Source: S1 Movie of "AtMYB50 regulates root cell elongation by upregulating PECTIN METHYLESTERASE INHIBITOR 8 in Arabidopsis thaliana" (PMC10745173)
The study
The authors ask how the transcription factor MYB50, whose gene is a reported direct target of the transcription factor UPB1, fits into the UPB1 network that controls primary root growth. They use fluorescent reporters, inducible lines, RNA-seq and ChIP-seq.

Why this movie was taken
It follows both proteins at once in living roots. Six-day-old upb1-1 mutant seedlings carry CFP-UPB1 under an estradiol-inducible promoter and MYB50-GFP under MYB50's own promoter. They were placed in chambered cover glass in medium with 5 µM estradiol, which switches on CFP-UPB1. Red is propidium iodide, which outlines cells; blue is presumably CFP-UPB1 and green MYB50-GFP (the caption does not give the colours). Both proteins are expected mainly in nuclei. Single merged view of several roots, confocal tile-scan, 20× objective, one frame every 40 min for 7 h 20 min; clock in h:m at lower left. No scale bar is shown.

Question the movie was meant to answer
After estradiol is added, do the CFP and GFP signals change, when, and where along the root?

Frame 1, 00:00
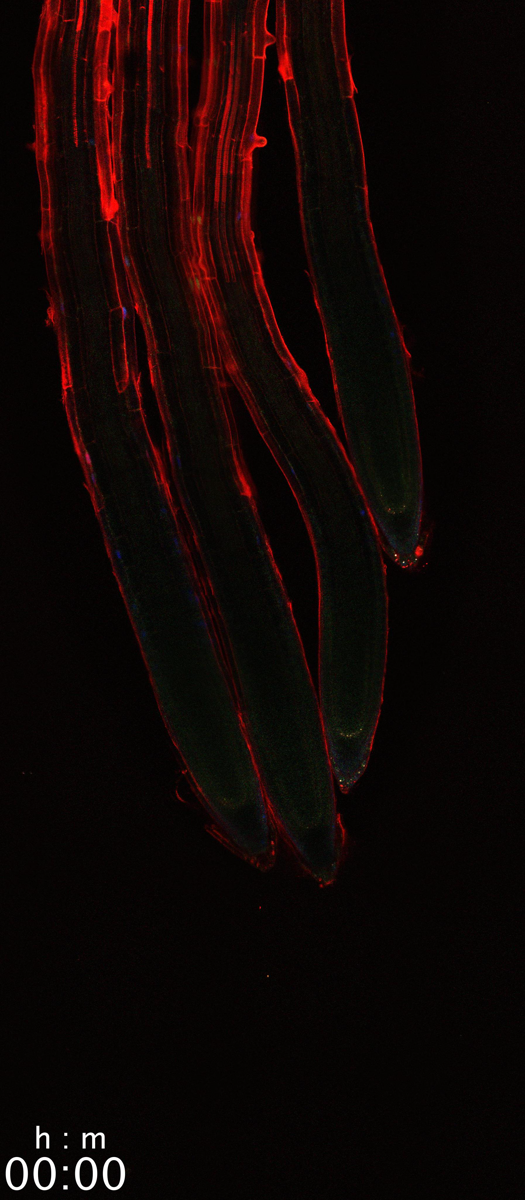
Four Arabidopsis primary roots are growing tip first. Under each root cap, the meristem makes new cells; these leave division at the transition zone, elongate, then differentiate farther up the root. Earlier work showed that UPB1, a bHLH transcription factor, represses peroxidase genes and so shifts the balance of reactive oxygen species that sets where division gives way to elongation; upb1-1 mutants have longer meristems [PMC7525048]. Here estradiol restores UPB1 as a CFP fusion in the mutant, while MYB50-GFP, driven by its own promoter, can report whether MYB50 responds.

At the start, both proteins are scarce. Presumed CFP-UPB1 marks only scattered, nucleus-sized spots, mostly in outer cells of the elongating and older regions. These could be promoter leak or early induction, since the delay between adding estradiol and the first scan is not given. Presumed MYB50-GFP is a few nucleus-like spots in older tissue of one root, plus a faint meristem haze that is hard to separate from autofluorescence. A speckled arc where the cap meets the meristem appears in both reporter channels, so it is probably autofluorescence or scatter, perhaps from starch-filled cap cells, not either protein. Propidium iodide mostly outlines walls and is largely kept out of meristem cells, so the tips look intact, and this frame serves as a near-baseline.

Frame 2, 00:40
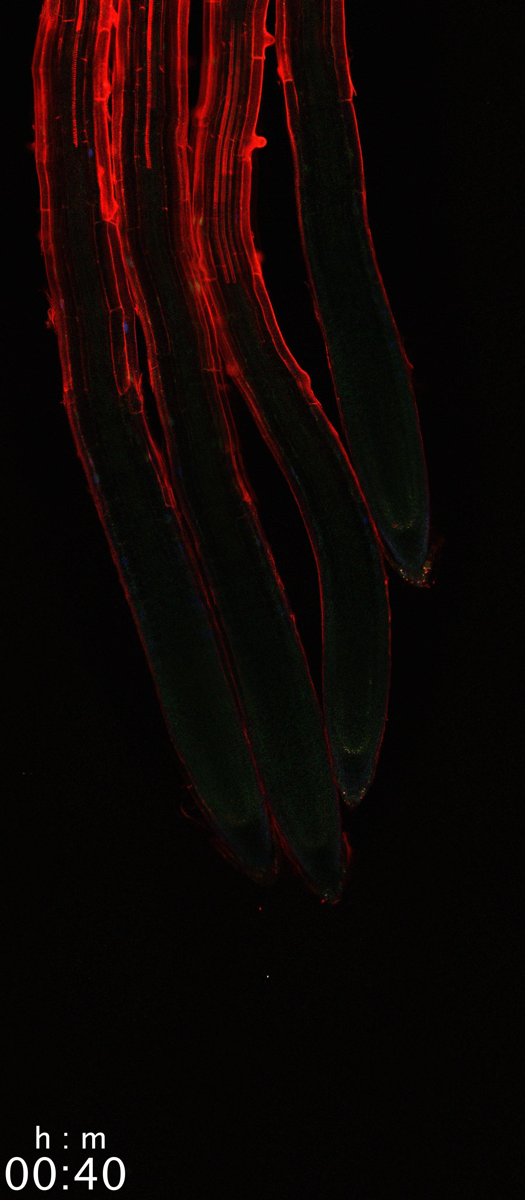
All four roots keep growing, but neither protein shows a clear response yet. Each tip advances by roughly a fifth to a quarter of a root width, while the older, hair-bearing tissue stays in place. The new length therefore comes from cells expanding between the meristem and that mature region, as turgor stretches yielding walls; individual divisions cannot be resolved here.

Presumed CFP-UPB1 remains confined to a few scattered nuclei. One in the outer tissue of the leftmost root persists, another higher up becomes clearer and one in the third root fades, a mixed pattern no larger than a small focus shift could produce. Presumed MYB50-GFP likewise stays a faint meristem haze, with the same few spots in older tissue. A lag is expected: estradiol must enter the cells and activate the chimeric transcription factor, then CFP-UPB1 must be transcribed, translated and matured. Any MYB50 response would probably come later still.

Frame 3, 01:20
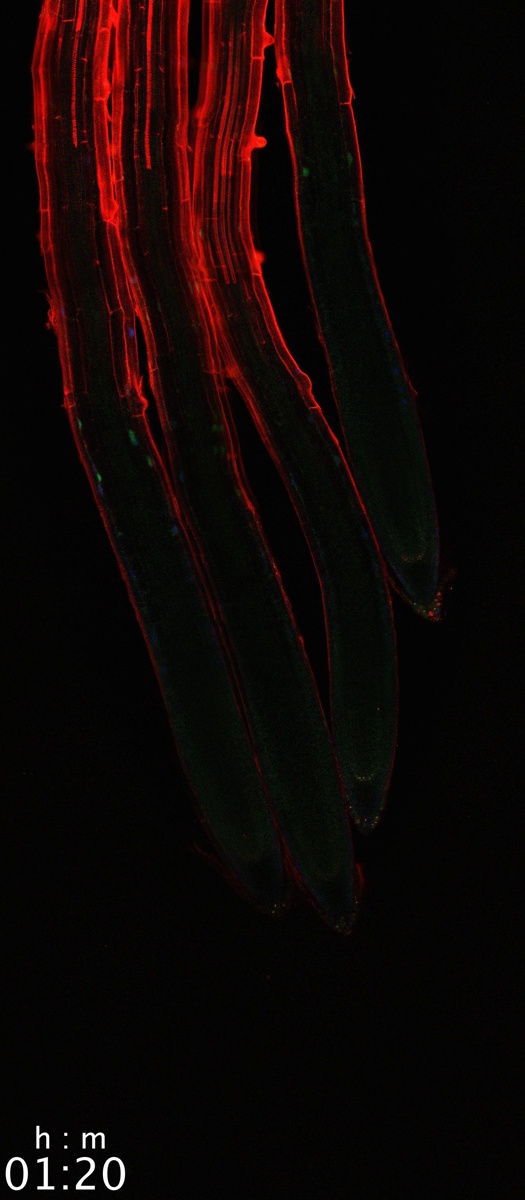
MYB50-GFP is beginning to accumulate in nuclei shootward of the meristem, the first clear change in either reporter. Several presumed MYB50-GFP nuclei now stand out where the leftmost root's cells finish elongating and begin to differentiate. Two flank the upper part of the rightmost root, one brightening from a barely visible spot, and a fainter one appears in the second root. Appearance in separate roots makes a simple focus shift less likely. The meristems keep only their faint haze.

Presumed CFP-UPB1 still marks only scattered nuclei, slightly more of them along the elongating flanks. MYB50 therefore does not visibly lag UPB1, and the rightmost root's brightening nucleus carries almost no CFP signal. Perhaps undetectably little UPB1 is enough to raise MYB50; more simply, MYB50 may be switched on by cell age, mounting or imaging without UPB1, and no uninduced root is shown to separate these.

Growth speeds up: each tip advances by nearly half a root width, about twice the first interval, so induction has not slowed elongation.

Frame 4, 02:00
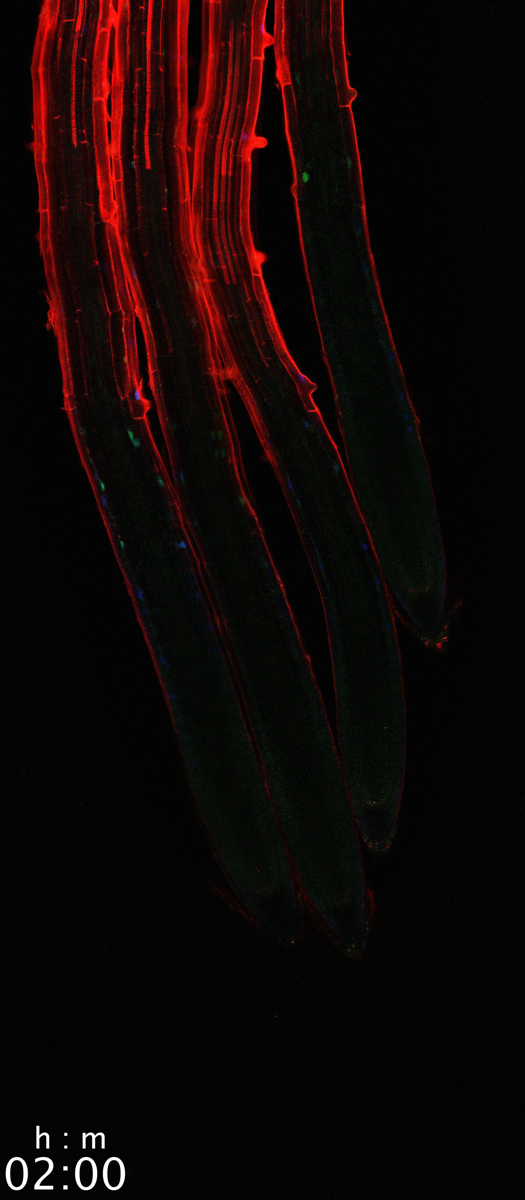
CFP-UPB1 induction is now becoming convincing. Its presumed nuclei are brighter and about twice as numerous in the outer cells of the elongating and early differentiating zones, clearest in the leftmost root and along the third. A bright one sits beside a root-hair bulge in the leftmost root, although a nucleus just shootward dims, so nuclear movement or focus still affects individual spots. Outer cells may respond first because estradiol reaches them sooner, but deeper CFP is also harder to detect. The meristems still show no clear CFP-UPB1 nuclei.

MYB50-GFP does not rise everywhere. The leftmost root keeps its positive nuclei, some beside or overlapping CFP signal; in the rightmost root one nucleus brightens while its partner dims slightly, and the second root's spots stay weak. The link to UPB1 thus remains unproven.

Tips advance about two fifths to half a root width, and hair-forming epidermal cells bulge outward, so elongation and differentiation continue.

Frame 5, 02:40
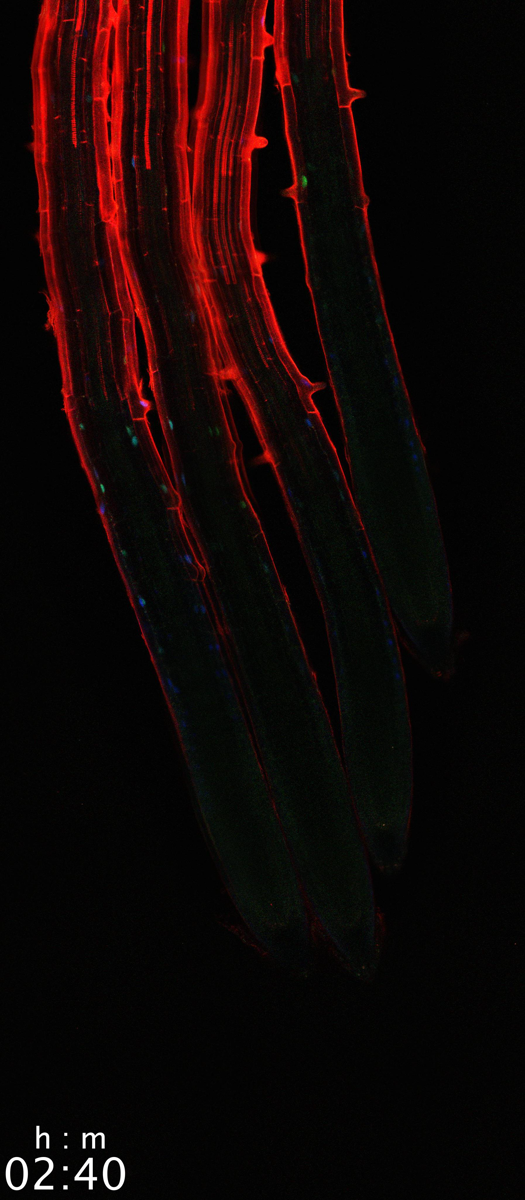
Both transcription factors now clearly share the same nuclei, mainly because CFP-UPB1 is rising where MYB50-GFP was already present. In the leftmost root, the nucleus near the young root hair was GFP-rich and now gains strong CFP signal with little change in GFP, and one on the opposite flank also gains CFP. MYB50 therefore came first in these cells, which argues against UPB1 having switched it on there. Other cases differ: a CFP-rich flank nucleus gains GFP, and one at the edge of the second root, barely visible before, shows both together. Nuclei with mainly presumed CFP-UPB1, and a faint pair inside the second root with mainly MYB50-GFP, make spectral bleed-through an incomplete explanation; cell type, age or differing induction could explain the mixture.

CFP-UPB1 also strengthens in some elongation-zone nuclei, while the meristems still show no clear nuclear signal.

Growth and differentiation continue. Tips advance by about a third to half a root width, fastest in the leftmost and rightmost roots, a hair on the third root lengthens by tip growth, and epidermal cells closer to the tips begin to bulge.

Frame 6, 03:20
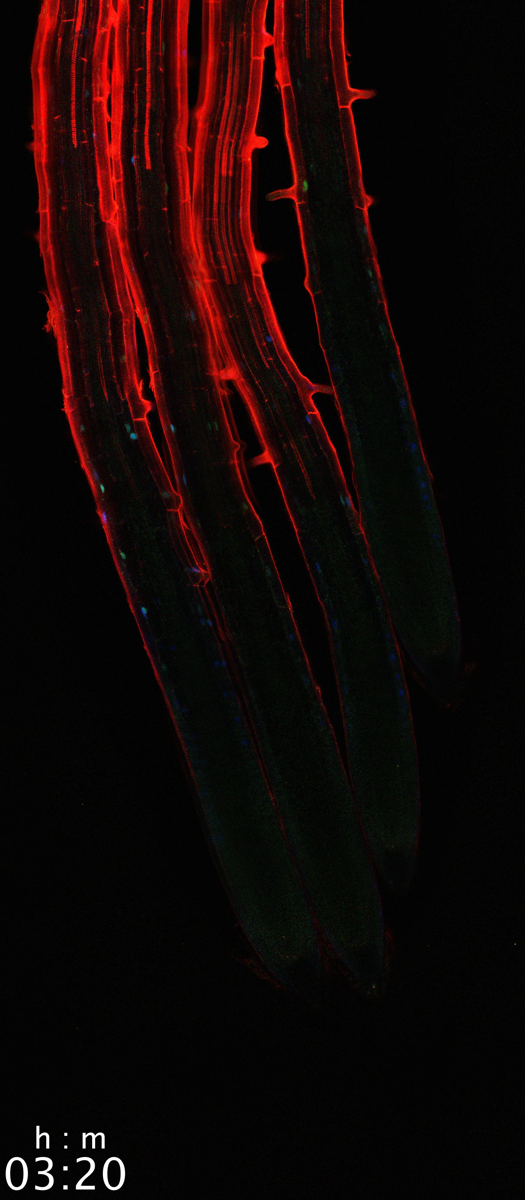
The CFP-UPB1 response is broadening among roots and moving tipward, while MYB50-GFP stays confined to a subset of maturing cells. Small presumed CFP-UPB1 nuclei become easier to see along the elongating flanks of the third and rightmost roots, and one in the third root's outer layer sharpens. In the rightmost root the closely spaced row now begins little more than two root widths behind the tip, so it includes small cells at or near the transition zone. The tipward meristem still lacks clear nuclear signal. Mixed CFP and GFP signal now also appears in a flank nucleus of the third root, so co-accumulation is not peculiar to the first two.

Individual cells still diverge. In the leftmost root, the CFP-rich member of the nuclear pair gains more CFP than GFP while an inner-flank nucleus dims; the second root's faint MYB50-GFP pair changes little. The bright nucleus at the leftmost root's hair bulge disappears while nearby nuclei remain, probably because it moved out of the optical plane, though protein loss is possible.

The leftmost and rightmost tips advance nearly half a root width and the two middle ones about a third, and hairs on the third and rightmost roots lengthen, so induction has not visibly halted elongation or tip growth.

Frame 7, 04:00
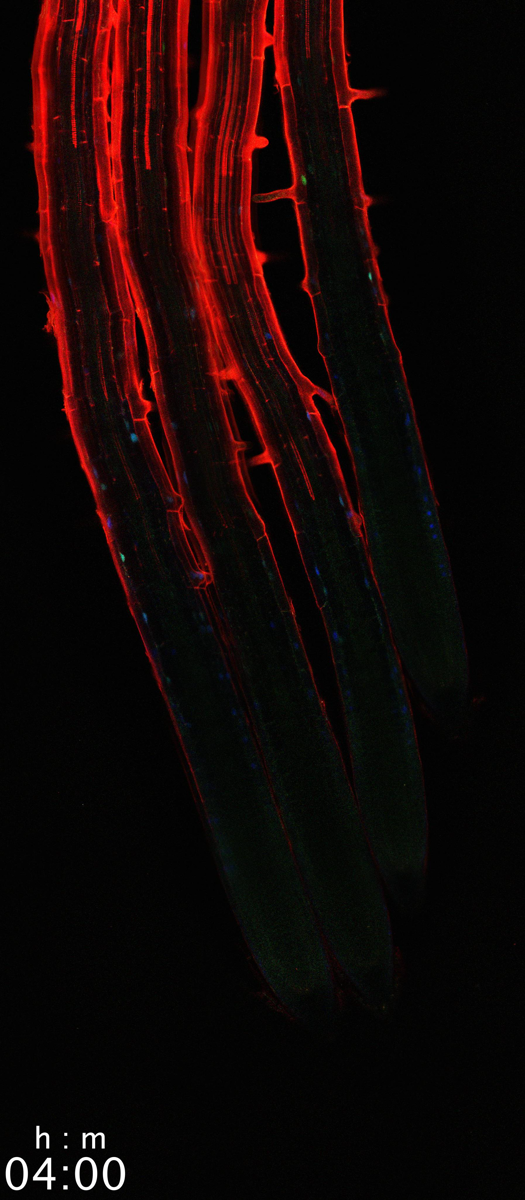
CFP-UPB1 accumulation keeps building through the elongation zone and toward the meristem, while MYB50-GFP does not rise with it. Presumed CFP-UPB1 nuclei brighten along the rightmost root's outer flank, down to about two root widths from its tip, and in the third root's elongating cells. Because this appears in separate roots, it probably reflects continuing induction more than focus. The tipward part of each meristem still lacks clear nuclei.

MYB50-GFP remains patchy and slightly weaker overall. One flank nucleus in the leftmost root brightens in both signals, but its shootward neighbour and the second root's inner pair fade; a mixed nucleus becomes distinct high on the rightmost root. CFP-UPB1 alone therefore does not predict visible MYB50-GFP; cell age, competence or repression by UPB1 could matter.

In the third root, a CFP-marked nucleus clears the base of a hair and lies within its shaft, consistent with the nuclear migration known to accompany hair tip growth [PMC13596882]. A second-root bulge becomes a short hair. The leftmost and rightmost tips advance nearly half a root width and the middle two about a third, so growth continues.

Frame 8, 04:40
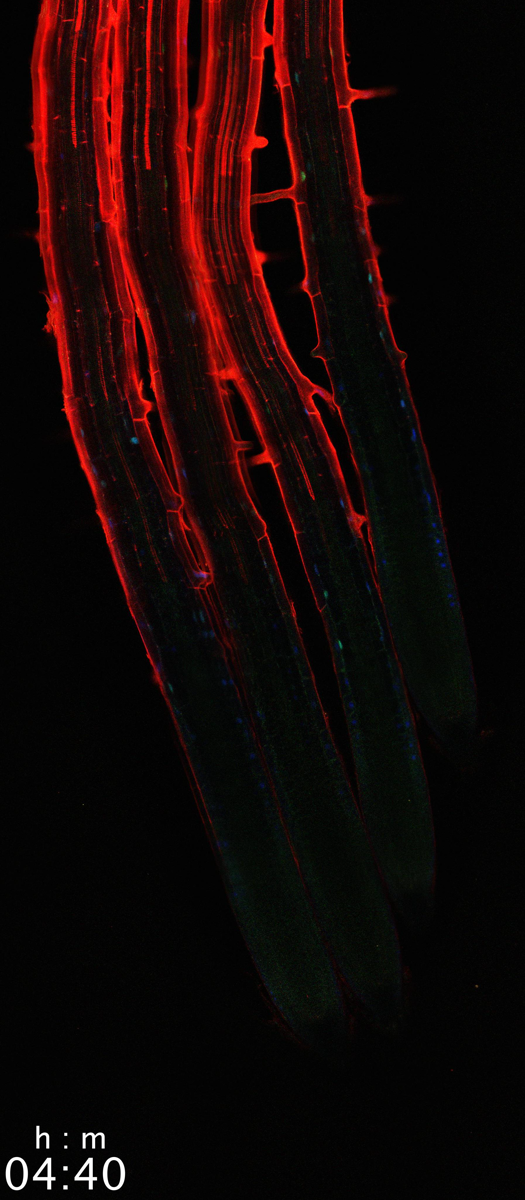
The elongation zone is stretching while CFP-UPB1 builds up inside it. Along the rightmost root's outer flank, presumed CFP-UPB1 nuclei brighten and act as markers: if matched correctly by their order, the closely spaced ones nearest the meristem ride tipward almost as fast as the tip, while more shootward ones move about half as far, widening the gap between the two groups by roughly a quarter. Cells between them are therefore expanding rapidly. CFP-UPB1 nuclei also appear about two root widths from the third root's tip, probably in its transition zone, and a few small ones appear in the thin outer layer flanking the leftmost meristem, probably lateral root cap.

MYB50-GFP now shows a more tipward response in the third root, where two nuclei near the end of the elongation zone carry mixed signal, one newly bright. This fits delayed MYB50 accumulation in CFP-positive cells, but it could equally follow cell age. The leftmost root's bright flank nucleus vanishes in both signals at once, so focus or movement still matters.

On both flanks of the rightmost root, epidermal cells form distinct hair bulges from barely raised walls, so differentiation continues. The leftmost tip now advances less than before, while the rightmost keeps its pace.

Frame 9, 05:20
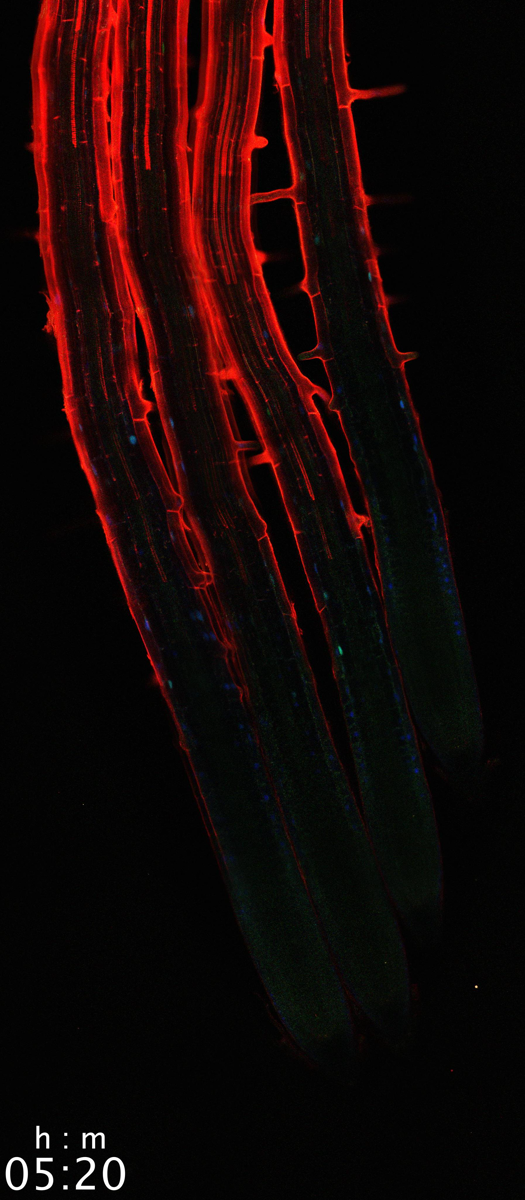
CFP-UPB1 is now evident in more elongating cells of all four roots, though individual rows still rise and fall. In the leftmost root, a nucleus on the outer flank becomes distinct and others sharpen on the opposite side; in the second, a clear nucleus appears beside the hair-forming zone. The brightest nuclei of the rightmost root's outer row dim just as fainter ones emerge along its inner flank, which probably reflects a small tilt or shift in the optical plane more than protein loss. In the third root, closely spaced nuclei reach to about two root widths from the tip, at the shootward edge of the meristem; the tipward meristem still lacks clear signal apart from small nuclei in the leftmost root's cap layer.

MYB50-GFP falls overall while CFP-UPB1 rises. In the third root, the more tipward mixed nucleus brightens while its shootward neighbour weakens; the leftmost root's mixed nucleus persists, but the rightmost root's GFP-rich one drops to about a third. MYB50 thus remains confined to a subset of cells.

On both flanks of the rightmost root, the recent bulges extend into short hairs, marking the switch to tip growth. The rightmost tip advances about two fifths of a width and the others little more than a quarter. Elongation continues, but the leftmost root is clearly slower than at 04:00; without a control, UPB1 cannot be separated from mounting as the cause.

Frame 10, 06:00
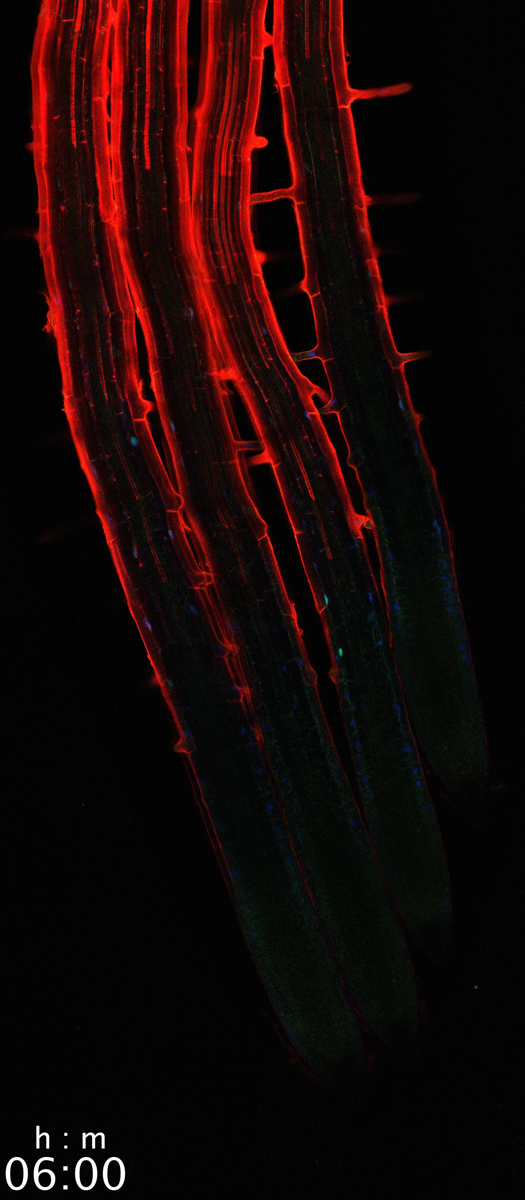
Root-hair initiation is moving tipward, in tissue where both reporters are present. Facing epidermal cells of the second and third roots swell from nearly flat walls into distinct bulges, and one does the same on the leftmost root's outer flank. Presumed CFP-UPB1 nuclei lie near these sites, so its accumulation has not blocked differentiation there.

In the third root, the shootward of the two mixed nuclei brightens strongly in both signals while its tipward partner stays bright. Its weakening at 05:20 therefore probably reflected focus more than falling expression. Both nuclei hold position as the tip advances, so these cells have stopped being carried by growth and lie beyond the end of elongation. MYB50-GFP thus still favours maturing cells, but it is fading in older ones: the rightmost root's GFP-rich nucleus is gone and its mixed flank nucleus dims in both signals. Across the field, fewer bright MYB50-GFP nuclei remain than at 05:20.

CFP-UPB1 strengthens in rows of closely spaced nuclei on both flanks of the leftmost root, about two and a half root widths from the tip, where cells are still small and are probably at or near the transition zone. The tipward meristem itself lacks clear signal. Tips advance about a quarter to a third of a root width, so growth continues.

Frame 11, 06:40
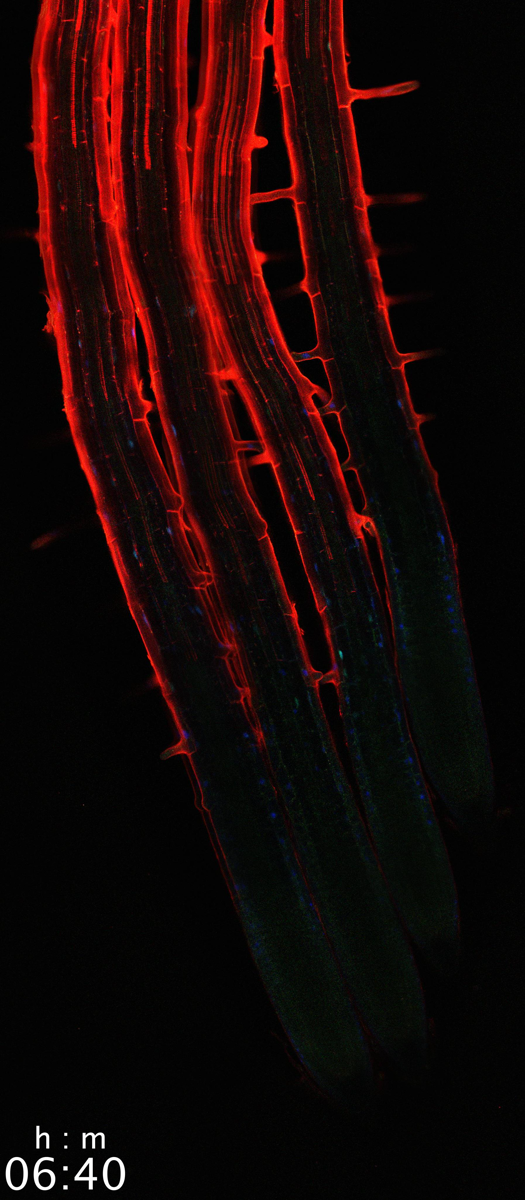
Root-hair cells are moving from bulge formation into outgrowth, and CFP-UPB1 marks their nuclei following that change. The facing bulges of the second and third roots extend until they almost meet, and the leftmost root's outer bulge becomes a short hair. A presumed CFP-UPB1 nucleus beside each facing bulge shifts tipward to the hair base while the bulge holds position. This fits the known actin-dependent movement of nuclei toward hair initiation sites [PMC13596882], so UPB1-positive cells still polarize.

CFP-UPB1 also strengthens on the rightmost root's outer and inner flanks and in the leftmost root's small, closely packed cells near the transition zone, which favours continuing induction over a simple tilt. MYB50-GFP remains patchy. The third root's shootward mixed nucleus fades in both signals, but its tipward partner persists, a weaker one appears just beyond it, and faint mixed or GFP-rich nuclei emerge on the opposite flank and in the second root. New, more tipward cells thus show MYB50 while older ones lose it, with little net change.

Small CFP-UPB1 nuclei also line the leftmost root's cap layer beside the meristem, but the tipward meristem itself stays without clear nuclei. Tips advance about a quarter of a root width, somewhat more in the rightmost root.

